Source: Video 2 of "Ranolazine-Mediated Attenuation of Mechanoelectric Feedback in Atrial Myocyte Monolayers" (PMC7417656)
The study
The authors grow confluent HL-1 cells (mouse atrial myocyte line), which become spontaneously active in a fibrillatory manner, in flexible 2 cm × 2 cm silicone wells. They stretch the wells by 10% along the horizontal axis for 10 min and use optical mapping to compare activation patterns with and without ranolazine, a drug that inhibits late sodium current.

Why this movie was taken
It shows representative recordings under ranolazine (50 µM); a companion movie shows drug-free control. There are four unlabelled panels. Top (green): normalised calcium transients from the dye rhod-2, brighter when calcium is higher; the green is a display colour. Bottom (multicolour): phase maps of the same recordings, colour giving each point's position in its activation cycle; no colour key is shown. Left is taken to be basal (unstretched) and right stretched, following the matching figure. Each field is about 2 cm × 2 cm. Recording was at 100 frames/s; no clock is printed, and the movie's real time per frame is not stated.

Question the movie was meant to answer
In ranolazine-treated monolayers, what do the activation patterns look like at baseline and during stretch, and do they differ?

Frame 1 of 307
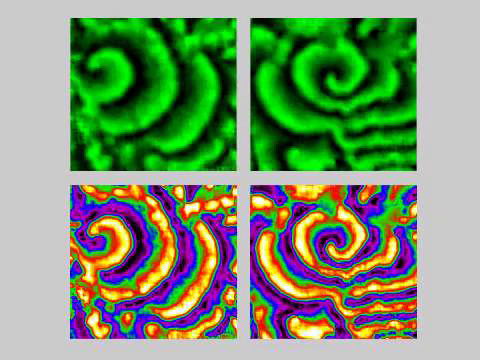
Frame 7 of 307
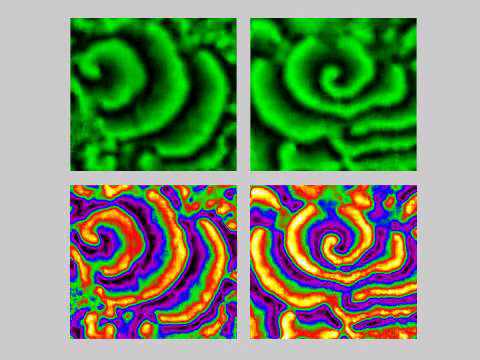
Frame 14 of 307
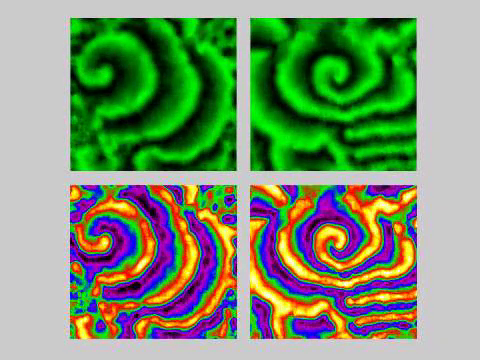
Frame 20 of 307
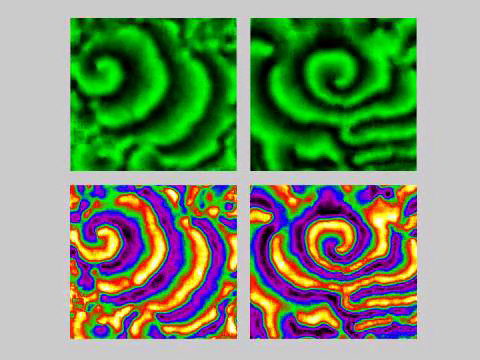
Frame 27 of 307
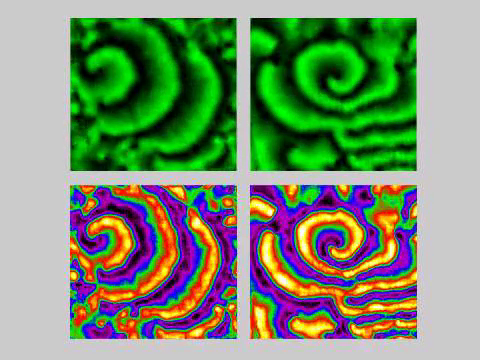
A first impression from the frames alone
The persistent fork may hide a second phase singularity, so this may not be strictly a one-rotor sheet. The crowded waves end freely at a fixed fork (frames 1, 9, 44, 97, 280). At other points in the turn, the arm and a stacked wave are joined as a hairpin (frames 18-20, 53, 105, 132, 193, 272). The join opens and closes on the rotor's own period at nearly the same place. In an excitable sheet, a wave end away from the boundary marks either a phase singularity or the end of a line of block. If the two sides of the fork hold different numbers of wave crests, phase must wind around it even though all these cells share one rate. My inference is that the sheet holds a dominant rotor plus a fixed satellite pivot or line of block. A rate map would miss this because both follow one-to-one. The notes treat the fork only as a slow-conduction boundary.

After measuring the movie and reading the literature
Fixed wave fork hides a second phase singularity
In one stretched heart-cell sheet described as having a single spiral wave, the fixed spot where the crowded waves end is a true second twist point in the rhythm (297 of 297 frames tested), but almost none of the sheet is paced from it, so it is probably a follower of the main spiral.

HL-1 atrial sheets often sustain a rotating wave. The paper describes this ranolazine-treated, stretched sheet as showing a single rotor. The first reader suspected that the fork below the core, where crowded waves end, is a second singularity. It is, in this one recording.

I integrated phase around the fork on 297 frames. The winding is -1 in 297 of 297 at radii of 9, 15 and 20 px, 296 at 5 px and 292 at 25 px; two control spots give zero on every frame, and a third does except at one radius. The fork stays within about half a pixel and at the same site in all thirds of the movie. The regular sheet beats at one rate, so a rate map would miss it. The refutation condition is not met.

The reader left open a satellite pivot or a line of block. The null is a point at this resolution, with no long block line. It does not behave like a driver. Traced backward, 4451-4463 of 4536 points lead to the core and 0-4 to the fork. The same tracing does find a second driver when there is one: in model sheets with two rotors each received about half. Around the fork, part of the loop runs backward, by an amount close to that of followers in a one-rotor model and unlike true model rotors. Waves on the right turn under the fork, run left, and are met one cycle late by the next rotor arm, which explains the hairpin.

The cause is untested. In the model, slow tissue plus a partition was sufficient and either alone was not, but no partition is resolved in the movie. The smallest loops look rotor-like, so a tiny entrained circuit about three camera pixels in radius is not excluded (about 9%).

Ten persistent satellites occur in regular tissue in three of four panels, none in control basal; each drew at most 19 points. In control stretch about a fifth of the traces left the field, so that panel is weaker. A rule for satellite sign was tried and withdrawn (7 of 10, partly circular).

The paper's density, about two per cm2, already implies about eight singularities per sheet, though the fork is shown without comment in Figures 2B and 7. Non-driver singularities at conduction block are established. This is a clean, stationary example of a known kind. That complexity counts followers as well as drivers is an inference.

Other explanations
A) Entrained micro-rotor at the fork. For: one-way phase up to about r=4 px; at r=5 px one loop per turn would need about 1.3 cm/s, near the paper's mean velocity. Against: 0-4 of 4536 points of territory; retrograde phase from about r=8, unlike model rotors. Not excluded: the circuit would be about 3 camera pixels in radius, near the filter size, and a weak rotor entrained by a faster one was not modelled. 9%.
B) Blur mixing two antiphase wave trains over a short block. For: the second harmonic survives at the fork (1.26 of surroundings; core 0.68), as at model partition defects (0.59-1.3; model core about 0.15). Against: blur cannot set the winding at r=20-25 px. It describes how the null is formed and is part of the passive account.
C) Slow boundary with zero winding (the stated refutation): excluded, 297 of 297.
D) Noise or display artefact: under 2%. Controls give zero, about 0.5% of values are clipped, frame differences show no splice or repeat.
E) Independent driver at its own rate: under 3%, one shared rate.

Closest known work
PMC8494009 (passages opened), nearest: phase defect framework; singularities are detected on conduction-block lines even with no rotor core. Same: singularities tied to block rather than drivers. Differs: there they jump along the line; here one stays within about 0.5 px and keeps its charge at large loop sizes.
PMC13705599 (passages opened): conventional phase mapping gives false driver detections at functional block. Same warning. Differs: its simulated false detections sit on a block with zero total index; the fork has index -1 at nearly every loop.
PMC7417656 (source, opened): same recording, called a single rotor.
PMC6139329, PMC6251188, PMC7386053: titles and abstract openings only.
Left as new: one clean stationary example in an HL-1 sheet, with its territory measured.

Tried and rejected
Zero-winding boundary: rejected. Slow region alone or partition alone: no satellite in the model. Long block line from the fork to the lower defect: not supported.
Withdrawn: the idea that satellite sign is set by the slower side. In the model the five partition satellites listed kept their sign when the rotor was reversed, but short partitions added opposite-sign defects. In the movies the shorter-wavelength side predicted the sign in 7 of 10 satellites, failed in 2 and tied in 1, and the test is partly circular because a dislocation has more crests on one side by definition.
Measurements against my reading: smooth small loops at the fork; (129,43) is one-way out to r=8 and drew 0-14 points, so it is the least clear follower; heavy blur degrades the tracing; in control stretch 418-421 of 1947 traces left by the panel edge, so off-field sources are possible.
The phase panels were not decoded. Clock caution: left panels are faster per frame than right (25.1 against 27.5; 22.5 against 24.4), opposite to Figure 2, so rates are not compared between panels.

